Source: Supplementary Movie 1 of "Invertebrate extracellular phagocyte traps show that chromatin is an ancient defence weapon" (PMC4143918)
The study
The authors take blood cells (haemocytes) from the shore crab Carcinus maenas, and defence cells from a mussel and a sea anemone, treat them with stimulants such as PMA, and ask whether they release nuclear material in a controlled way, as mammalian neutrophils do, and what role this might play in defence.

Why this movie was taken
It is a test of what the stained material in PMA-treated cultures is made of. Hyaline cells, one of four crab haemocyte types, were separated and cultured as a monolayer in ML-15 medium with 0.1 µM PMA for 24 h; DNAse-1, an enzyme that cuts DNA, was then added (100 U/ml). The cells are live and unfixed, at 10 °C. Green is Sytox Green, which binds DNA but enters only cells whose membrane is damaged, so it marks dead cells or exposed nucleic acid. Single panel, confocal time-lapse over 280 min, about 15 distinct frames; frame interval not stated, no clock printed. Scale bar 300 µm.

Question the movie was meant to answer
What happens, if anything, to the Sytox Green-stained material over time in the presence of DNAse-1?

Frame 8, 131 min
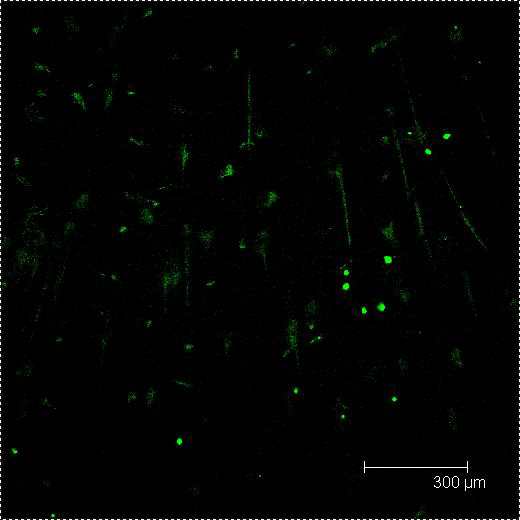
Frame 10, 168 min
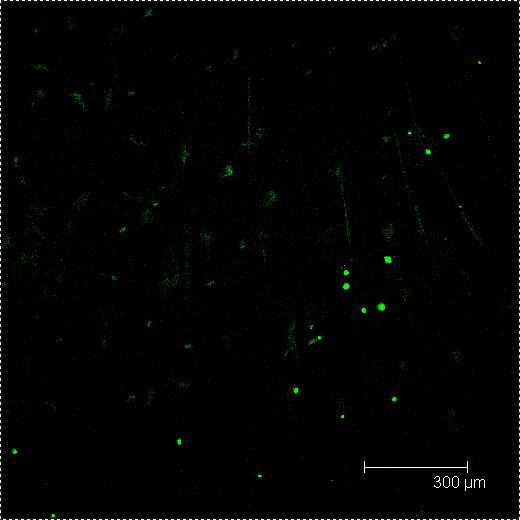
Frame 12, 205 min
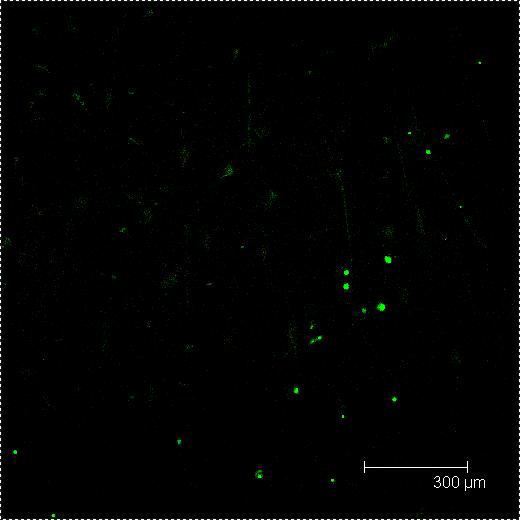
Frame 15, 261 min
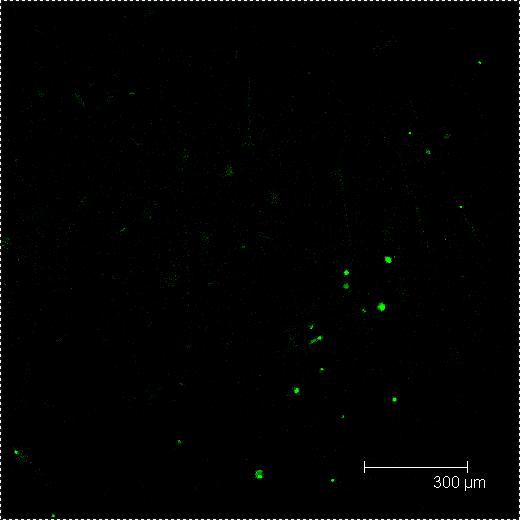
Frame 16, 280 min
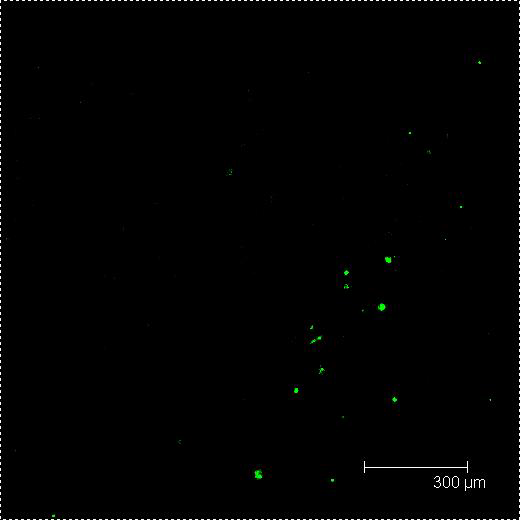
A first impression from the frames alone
One nucleus enlarges, becomes a ring, then fills in and stays bright for over an hour in active DNAse. Frames show: a tiny spot appears, brightens by 187 min, forms a ring around a bright remnant at about 205 min, then becomes one of the brightest bodies in the field by 224 min and remains so at 280 min. Other swollen nuclei faded soon after spreading. Established: in mammalian neutrophils, nuclear chromatin can expand inside the cell before the plasma membrane opens. Inference: this cell may show that intermediate, with a boundary that lets in dye but not much enzyme. If so, it separates loosening of chromatin from release. Gradual dye entry into an already damaged cell could look the same.

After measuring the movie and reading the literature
A dying cell fills around its bright core
Late in a DNA-digestion movie, one crab blood cell lights up as a small spot that stays in place while a dimmer, cell-sized area appears beside it and fills in, which looks more like a newly damaged cell filling with stained material than like a nucleus opening into a ring.

Three things speak against the finding as written. The ring is not closed: a test that detects a large visible ring elsewhere gives almost nothing at the ring frame, where the shape is an open arc. It is one frame of one body among 21 tracked. And its cause cannot be tested here, because there is no membrane, nuclear-envelope or RNA label, no bright-field image and no movie without DNAse.

What is seen is real. Nothing is there at 93-112 min. A 7 um spot appears at about 131 min and brightens; by 261-280 min it is a 25 um body. The field is stable and most of its surroundings fade, so drift and gain do not explain it. Frame 14 repeats frame 13, so the filled state lasts 56 min over three independent frames.

The spot does not turn into the arc. It stays in place and brightens while the dimmer area appears beside it, and it is unsaturated at that step. In the paper's stained crab cells a nucleus is about 12 um and a cell about 20-26 um. The spot is nucleus-sized or smaller; the final body is cell-sized. The outline is therefore more likely the cell's than the nucleus's; this is inference.

Among six bodies that lit up after the third frame, two clearly show a spot first and a surround later, one was just starting, and three do not. Lasting in DNAse is not special: four of fifteen older bodies remain to the end, and one grew in a similar way, from 14 to 24 um. Another grew and later faded. Compact bodies also outlast traps in the anemone movie.

Best explanation (about 50%): ordinary late death, with dye marking first the nucleus and then the cell body. Two facts weaken it. Dye alone should cross a damaged cell in minutes, not over an hour. And the paper's fixed, Sytox-stained cells show nuclei without an obvious cell-body signal. Both favour DNA leaking from the nucleus within a still-bounded cell, an intermediate of trap release (about 30%), in line with the paper's electron microscopy and with neutrophils, whose chromatin fills the cell before release. Against that, the core never dims and no trap is released by 280 min.

The paper uses this movie only to show that released material dissolves, and no figure viewed shows this sequence. What is left as new is at most one live crab cell in a stage known from neutrophils.

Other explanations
1) Intracellular ETosis intermediate, about 30%: chromatin leaks from a breaking nucleus into a still-bounded cell. For: late surround, cell-sized endpoint, Fig. 5 nuclei-only staining, TEM of swelling and nuclear membrane breakdown (Fig. 1f). Against: the core brightens rather than dims while unsaturated, although continuing dye entry could mask loss; in PMA-treated neutrophils nuclear swelling is seen before impermeant dye; this cell never releases a trap by 280 min.
2) A nucleus itself swelling to a ring, as first written, about 8%. Against: stationary core, no closed ring, endpoint about twice the normal nucleus.
3) Two overlapping cells, or a cell moving or rounding up into the confocal plane, about 10%. For: eccentric core, changed shape in frame 16, new body beside an old trap. Against: steady position; no z-stack to settle it.
4) Codec or noise: under 2% for the growth. The arc itself is less secure: one frame, adjoining an 8-pixel block boundary, and the hole test failed.
A barrier to DNAse is not needed to explain persistence: 4 of 15 older bodies lasted all 280 min.

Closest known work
Nearest: PMC6138659 (opened, passages): neutrophil chromatin swells, fills the whole cell, then the membrane ruptures. Same idea of a cell-filling stage; differs in human cells, membrane and chromatin labels, no added DNAse. Left as new: at most one live crab cell, identity of stain unknown.
PMC4143918 (source, opened): same cells and stimulus; swelling and membrane breakdown in fixed TEM, dead cells with round nuclei; no such live time course.
PMC5423591 (opened, passages): PMA gives nuclear swelling first; ionomycin gives pores and dye-positive material inside cells before leakage, which resembles this order; neutrophils, no DNAse.
PMC5574961 (opened, passages): Sytox Green fills cytosol, then nucleus; gradual two-compartment filling, but opposite order and much faster.
PMC10998917 (opened, passages): PMA-exposed ctenophore cells include ETotic and ordinary dead Sytox-bright cells; no such live sequence in passages read.
PMC8323900 (opened, passages): DNase1 acts on necrotic-cell DNA and is aided by proteases such as plasmin; bears on slow digestion, not on a ring.
PMC7132277 could not be opened.

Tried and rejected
Rejected: field drift (0.2 px or less after frame 3); global gain or bleaching (neighbours fade as it rises); a closed ring (hole test failed); the spot opening into the ring (core stationary); unusual DNAse resistance (4 of 15 older bodies last throughout); the claim that other growing bodies faded soon (x=380, y=306 did not; x=345, y=286 held about 21-22 um to 168 min and then faded, so fading after growth does occur). Simulation against a codec-made gap passed, but with an approximate model. My earlier statement that core dimming could not be tested because of saturation was too broad: frames 8-12 are unsaturated and show no dimming.

